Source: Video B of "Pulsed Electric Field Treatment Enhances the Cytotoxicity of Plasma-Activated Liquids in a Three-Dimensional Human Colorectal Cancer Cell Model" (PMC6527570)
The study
The authors grow multicellular spheroids of human colorectal carcinoma cells (HCT 116 expressing GFP). They test plasma-activated PBS (P-A PBS: saline exposed for 120 s to a cold helium plasma jet) and electropermeabilization (EP: eight 100 µs pulses, 1 Hz, 600 V/cm), alone or combined.

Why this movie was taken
It is one of four videos (A-D) following spheroids over time. The caption gives only "Video B", so the treatment is not certain; the four probably are PBS, EP in PBS, P-A PBS, and EP in P-A PBS, and by that order this may be EP in PBS, but P-A PBS alone is also possible. In the protocol, spheroids about 450-500 µm wide stay 4 h in the treatment liquid, then are rinsed and put in fresh culture medium for 7 days of follow-up (IncuCyte microscope, x10). Single panel: bright field (grey) overlaid with GFP (green), which the authors use to measure the area of viable cells. The printed clock runs from 1 to 166 hours over 166 frames, about 1 h apart. Scale bar 200 µm.

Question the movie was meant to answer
Do the size, shape and GFP signal of the spheroid change over the week after treatment, and if so when and where?

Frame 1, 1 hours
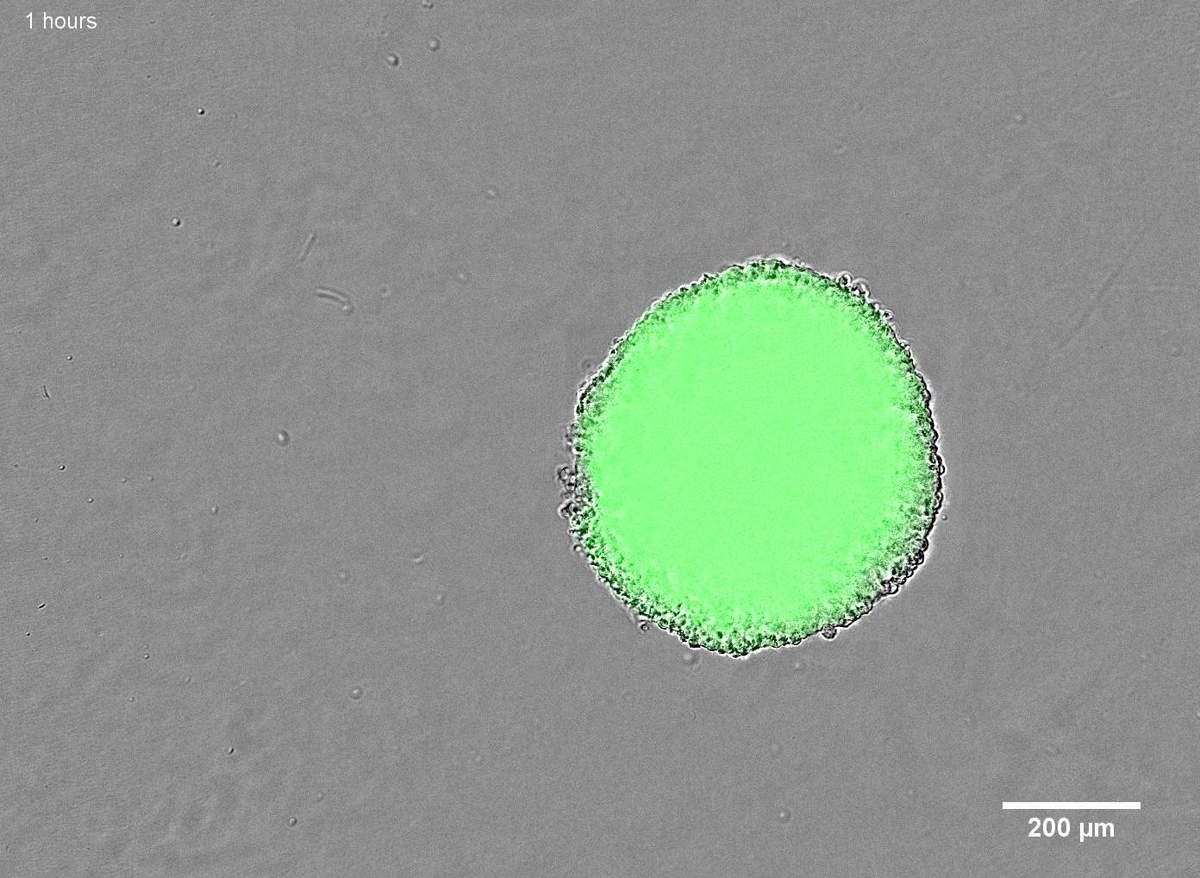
The HCT 116 spheroid is a small avascular tumour model: thousands of carcinoma cells held together by cadherin junctions and matrix, each making cytosolic GFP as long as it can synthesise protein and keep its membrane sealed. In spheroids of this size, oxygen and nutrients enter only from the surface, so cells usually divide in an outer layer while deeper ones slow down or starve. Treatments also arrive from outside. Hydrogen peroxide and nitrite in plasma-activated saline must diffuse inward past cells that consume them, whereas electric pulses open membrane pores that may reseal or let contents leak. The week in fresh medium tests whether damage stays in the shell and whether survivors regrow.

At 1 hour the spheroid is still a cohesive, nearly round mass, about 530 by 580 µm, and GFP fills almost all of it, so most of its cells have retained the protein. The rim is dimmer and grainy, with a few rounded cells protruding or loosely attached, mainly along one flank. That may be early surface injury, but the tissue is also thinner there and contributes less GFP, and ordinary spheroids shed some cells. The saturated signal would hide a weakened core, so this frame cannot identify the treatment.

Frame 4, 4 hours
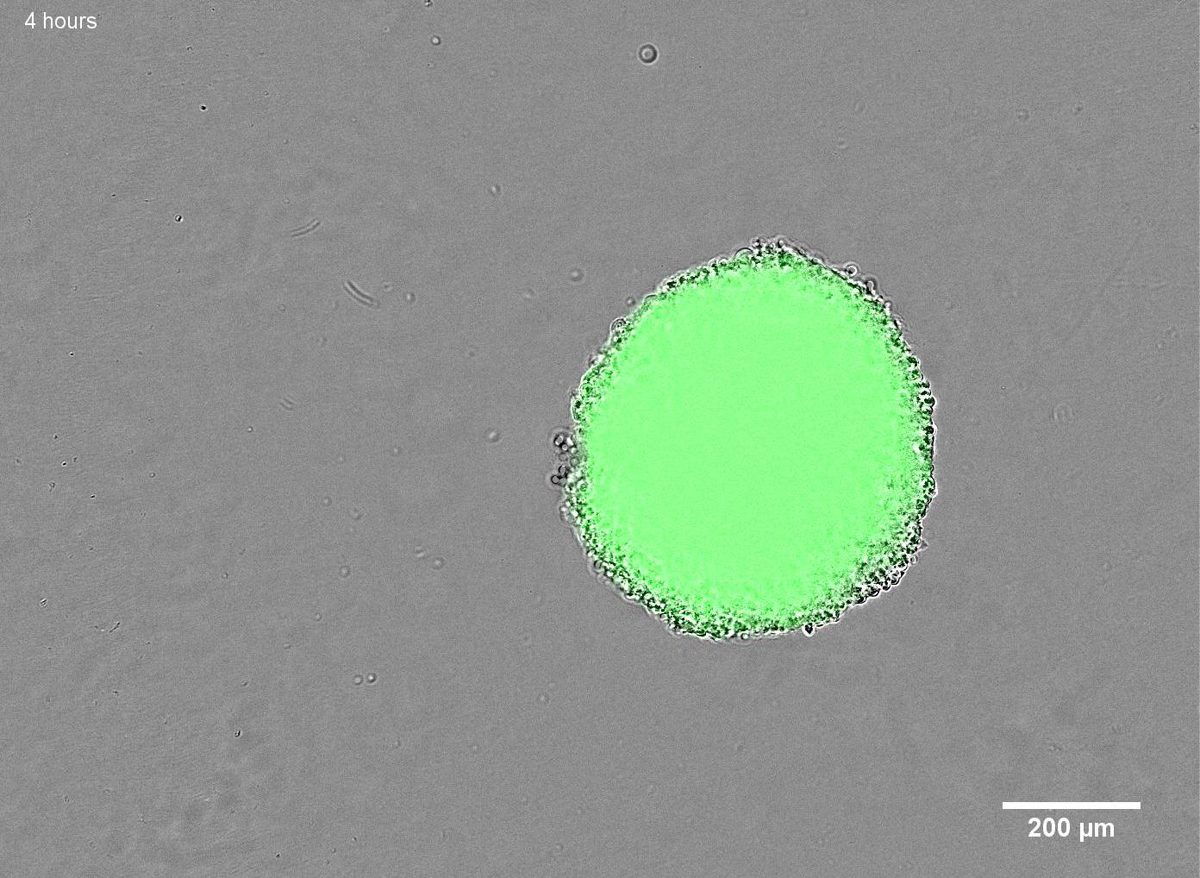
The outermost carcinoma cells are loosening from their neighbours while the rest of the spheroid holds together. At 1 hour the cells along the flank opposite the small protruding cluster still formed a fairly smooth, continuous edge. By 2 hours that edge had broken into separate rounded cells, and it stays bumpy at 4 hours. The cluster itself now stands slightly off the surface as distinct spheres, but remains attached. Rounding like this fits weakened cadherin contacts and a contracting cortex. It need not mean injury: the spheroid of Video A, probably the PBS control, has an equally grainy, rounded rim from 1 to 4 hours. Saline poor in calcium, or handling, may be enough.

The spheroid keeps its width, about 530 by 580 µm, and its GFP-filled interior is unchanged, so there is neither measurable growth nor bulk loss of GFP-retaining cells. Three hours is short compared with an HCT 116 division cycle (roughly 20 hours in culture), and dying cells can keep GFP until their membranes fail, so this stability does not yet show that the deeper cells are healthy.

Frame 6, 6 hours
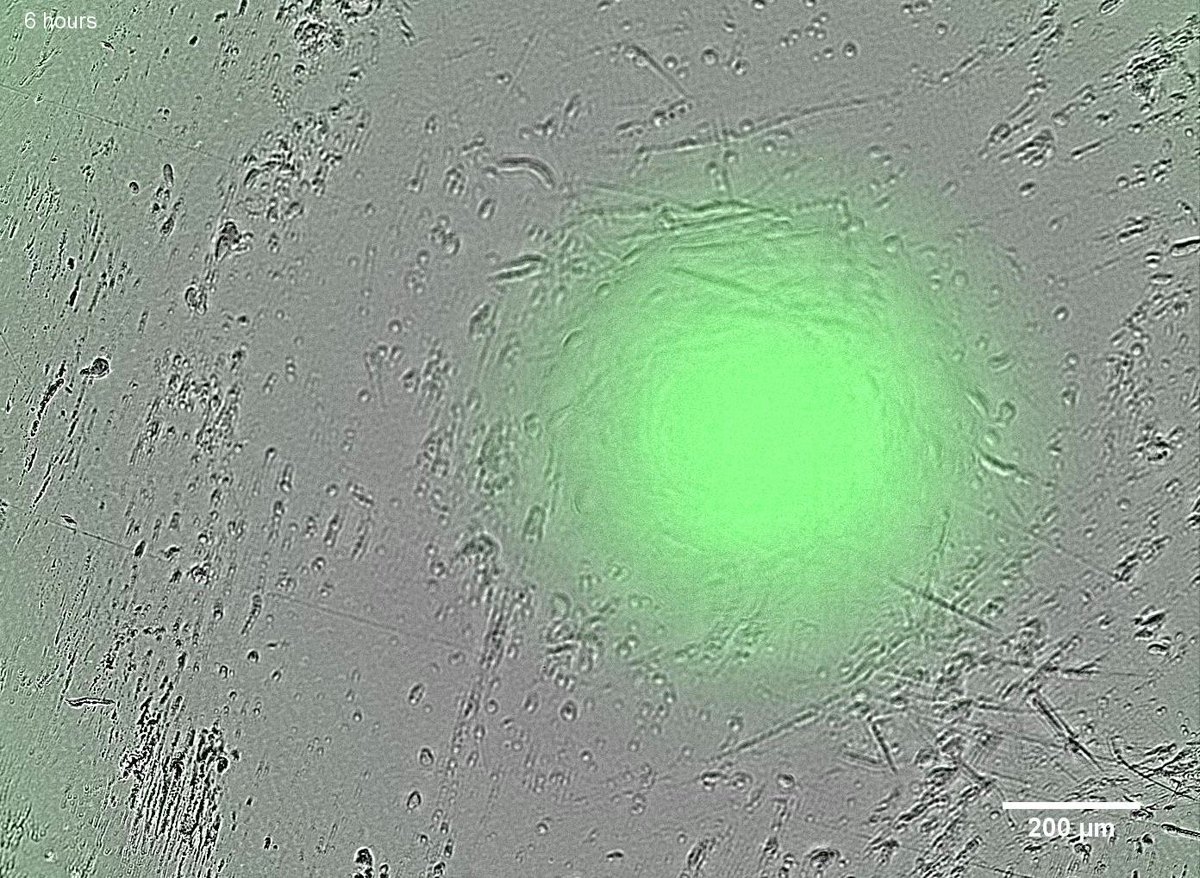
The carcinoma cells have probably just moved from treatment saline into culture medium. Between 4 and 5 hours the surrounding debris is replaced and a diffuse background appears in the GFP channel, strongest away from the spheroid. The same background appears at the same hour around the spheroids of Videos A, C and D, so it is medium autofluorescence and not GFP leaking from these cells. The first 4 hours, including the surface rounding, were therefore spent in the treatment liquid.

At 5 hours the spheroid measures about 620 by 600 µm, with a wider, grainier rim of separate rounded cells around a still GFP-filled interior. Its GFP area is up about 15% in an hour, too fast for division. The probable PBS control (Video A) widens by the same fraction, so the treatment is not needed to explain it. More likely the change of liquid lets loosened outer cells spread apart, perhaps after low calcium weakened their cadherins, or makes them swell.

At 6 hours focus lies on the scratched plate floor, so the blurred GFP shows only that a signal-retaining mass persists. Its apparent shrinkage is not cell loss.

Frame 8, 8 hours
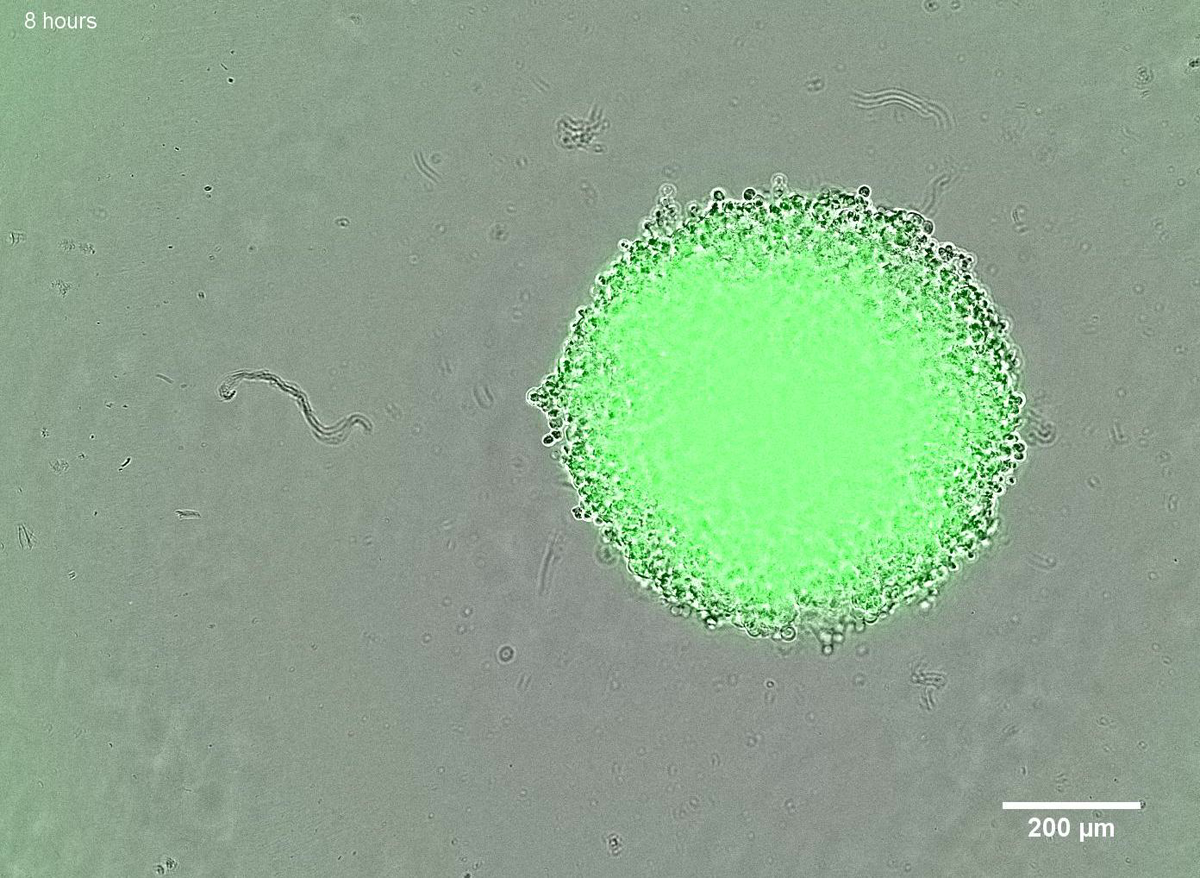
The spheroid's outer shell keeps loosening in fresh medium while its interior holds together. Back in focus at 7 hours, the spheroid measures about 690 by 650 µm, larger than at 5 hours and confirming that no mass was lost at 6 hours; it then barely widens by 8 hours. This is still too fast for division. Most of the extra width is rim, where round cells sit apart instead of packed into a smooth surface. Cells probably lose adhesion and the loosened layer sags outward, with some swelling possible.

By 8 hours a small knot of cells pushes farther out from one flank. Many edge cells look dark with little GFP, which could mean leaky membranes or simply thin tissue.

The spheroid of Video A, probably the PBS control, loosens just as much in these hours: GFP area reaches about 1.4 times its 1-hour value in both. The loosening is therefore mainly a response to leaving saline for medium and is not evidence of treatment injury. Medium calcium should help cadherins re-engage, so either that recovery takes hours or osmotic swelling also contributes.

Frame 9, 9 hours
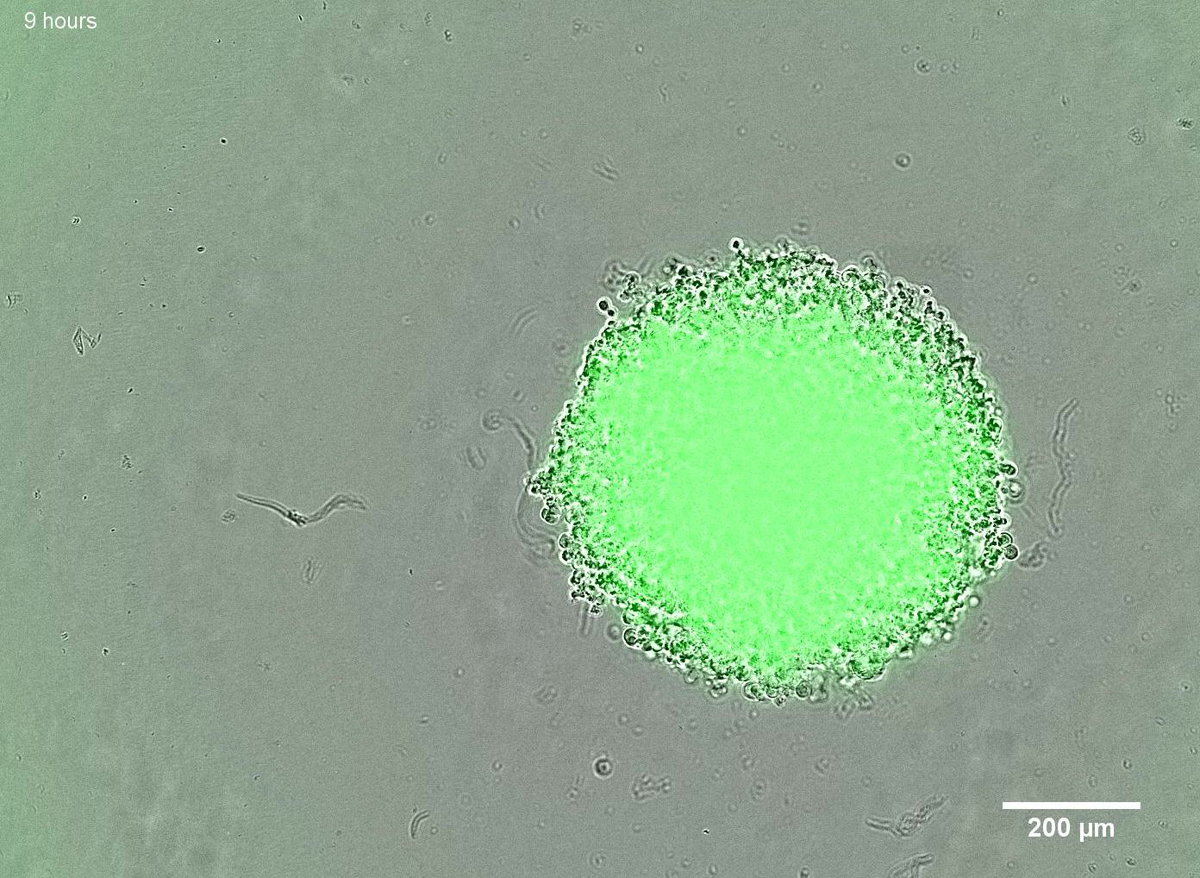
The spheroid's loosening has probably slowed to a plateau: allowing for the protruding cells, its body remains about 670 by 660 µm, and its GFP area is already a few percent below the 8-hour value. The rim is still a coarse layer of rounded cells, a few standing almost free of the surface, but no substantial piece of the shell has come away. GFP still saturates the interior, showing no bulk loss of protein from leaky cells, although a partial decline there would be hidden.

The spheroid and the plate floor both appear shifted by about 90 µm, and the spheroid of Video A shifts by the same amount, so this is a stage offset and the tissue has not rolled or been carried. Only the loose fibres move and bend independently, drifting in the liquid. The knot on its flank remains in the coarse edge but projects no farther, so I would not read it as progressive extrusion. Individual rim cells still cannot be tracked reliably, because they overlap and change focus.

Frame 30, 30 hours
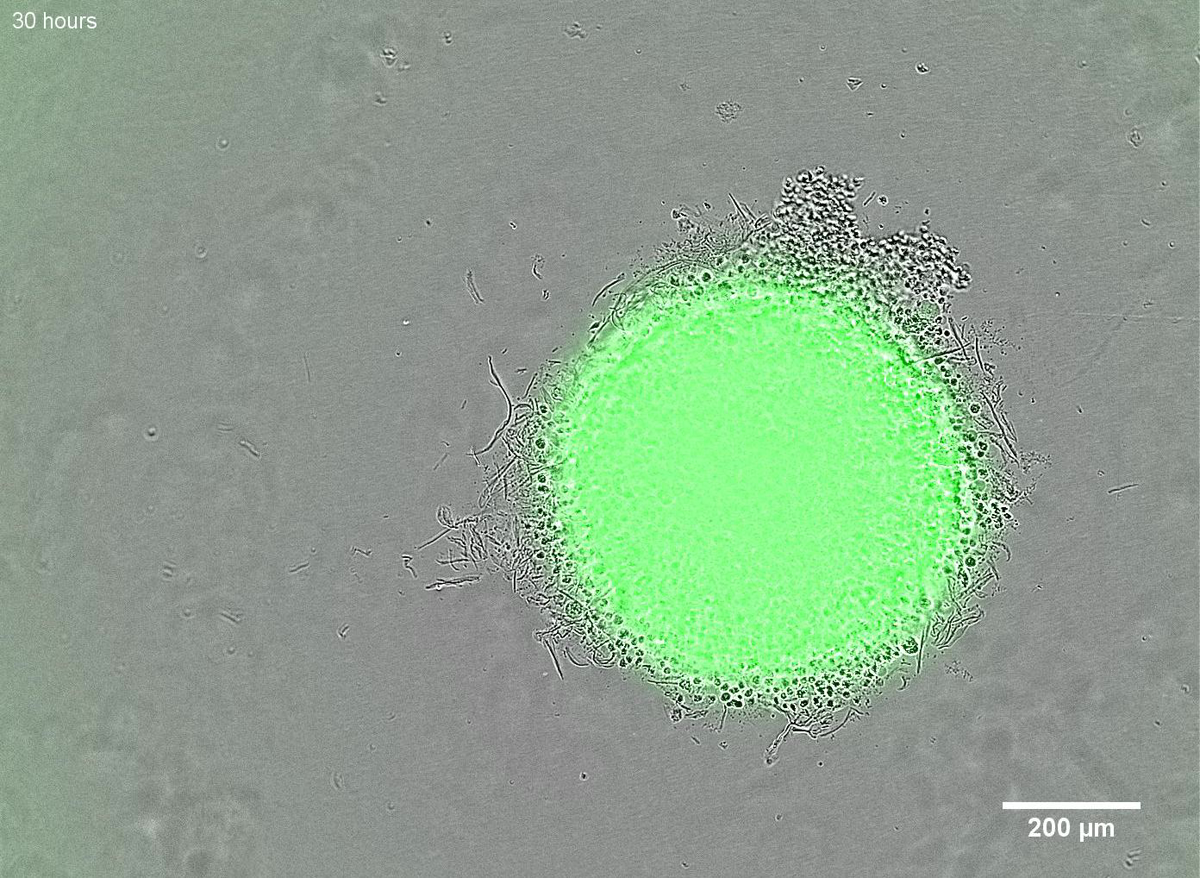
The spheroid has recovered cohesion and is now casting off a group of dead or dying cells. Between 9 and 13 hours it tightens from about 670 by 660 µm to roughly 600 by 570 µm, and strong GFP comes to reach almost to its edge, so many rim cells probably re-formed cadherin contacts and were drawn in by actomyosin tension. The 9-hour plateau was therefore the end of the loosening. The probable PBS control (Video A) tightens over the same hours.

Some cells are left out as the rest draws together. From about 12-13 hours, small knots of round cells stand outside the tightening body, and one grows on a single flank. A few cells in it still hold GFP at 15-20 hours, while most show almost none. By 30 hours it is a lobed clump, nearly without GFP although in focus, which fits leaky, dying cells released from the surface. The control gathers fibres but no such clump, so this shedding is probably a treatment effect. Fibres gather here too, passively.

The GFP-bearing body has meanwhile widened slightly, to about 620 by 600 µm, less than the control does. That fits survivors dividing behind their losses, though flattening or focus could contribute, and saturated GFP still hides the core.

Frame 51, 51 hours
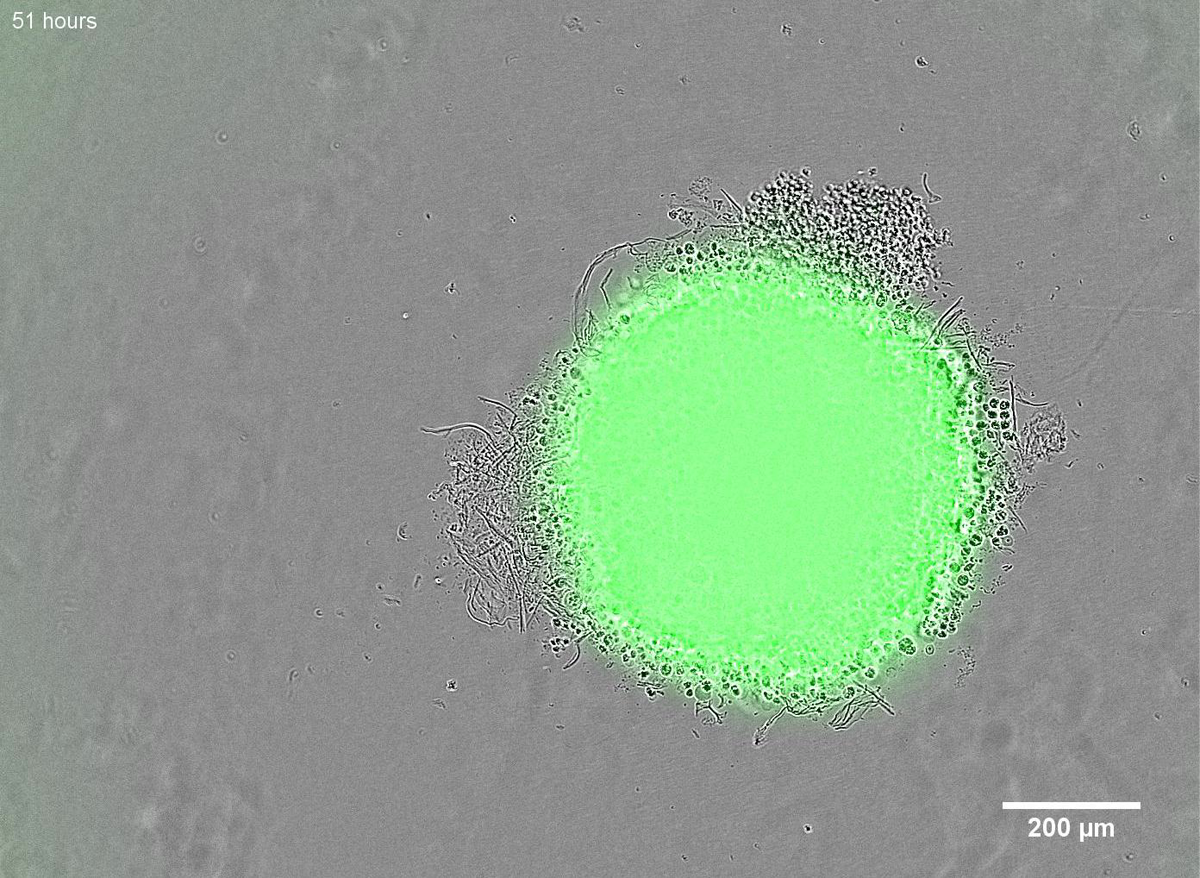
The surviving spheroid is holding together and growing slowly, while visible shedding from its surface has largely stalled. Its GFP-bearing body widens only from about 620 by 600 µm to roughly 640 by 650 µm over 21 hours, about one culture doubling time for HCT 116. Its GFP area rises about 9%, or a seventh in volume if it stays near-spherical; the probable PBS control (Video A) gains about 16% in area. Division is therefore probably confined to an outer layer thinned by the earlier losses, or offset by death; flattening or focus could also contribute. The interior GFP becomes more evenly saturated and glows past the edge, which fits continued protein synthesis or a thicker tissue, but not a readable core.

The dead-cell clump fills in its notch by 33 hours, then keeps nearly the same outline and stays almost without GFP. Most of the visibly injured surface cells were probably released before then, though cells dropping beneath the body would be hidden. At the clump's edge a pair of large round bodies, one granular and one smooth and each about 35-40 µm wide, keeps some GFP through at least 46 hours. They could be swollen or giant cells, or tight groups, and at least they have not fully leaked.

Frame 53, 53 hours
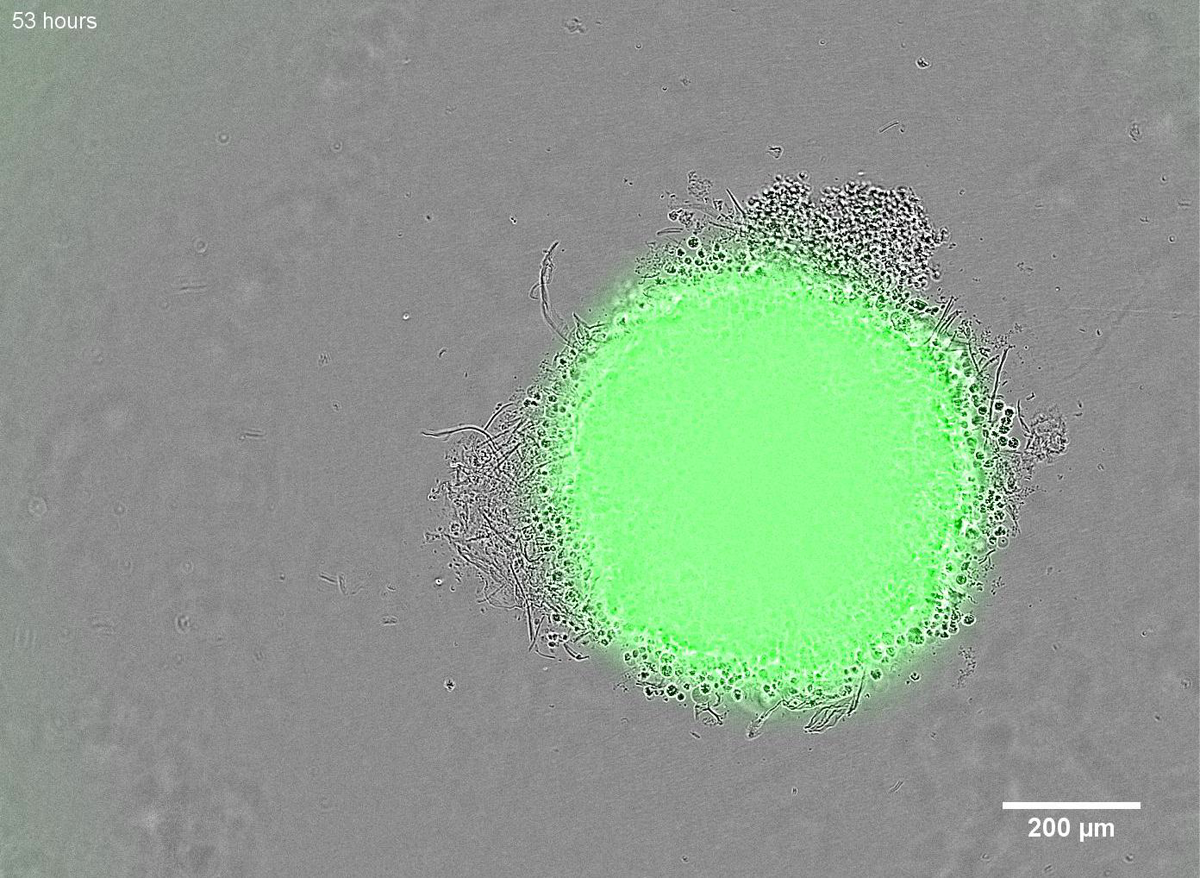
The spheroid is in a steady state over these two hours: the GFP-bearing body stays at about 640 by 650 µm, and no new group of cells leaves it. Two hours is only about a tenth of an HCT 116 doubling time, so even active division in the outer layer would be hard to measure. The stability therefore fits slow growth or a balance with death, and cannot separate them. Rim cells stay rounded and change places only slightly; their altered contrast is mostly focus.

The clump, still nearly without GFP, keeps its outline and position against the living surface. Its cells are probably held by residual adhesion, matrix or sticky material from dead cells. Loose particles drift and one long fibre swings away from the flank, yet the body and clump barely move. The spheroid may be settled or weakly attached to the floor, although gentle liquid movement would look the same.

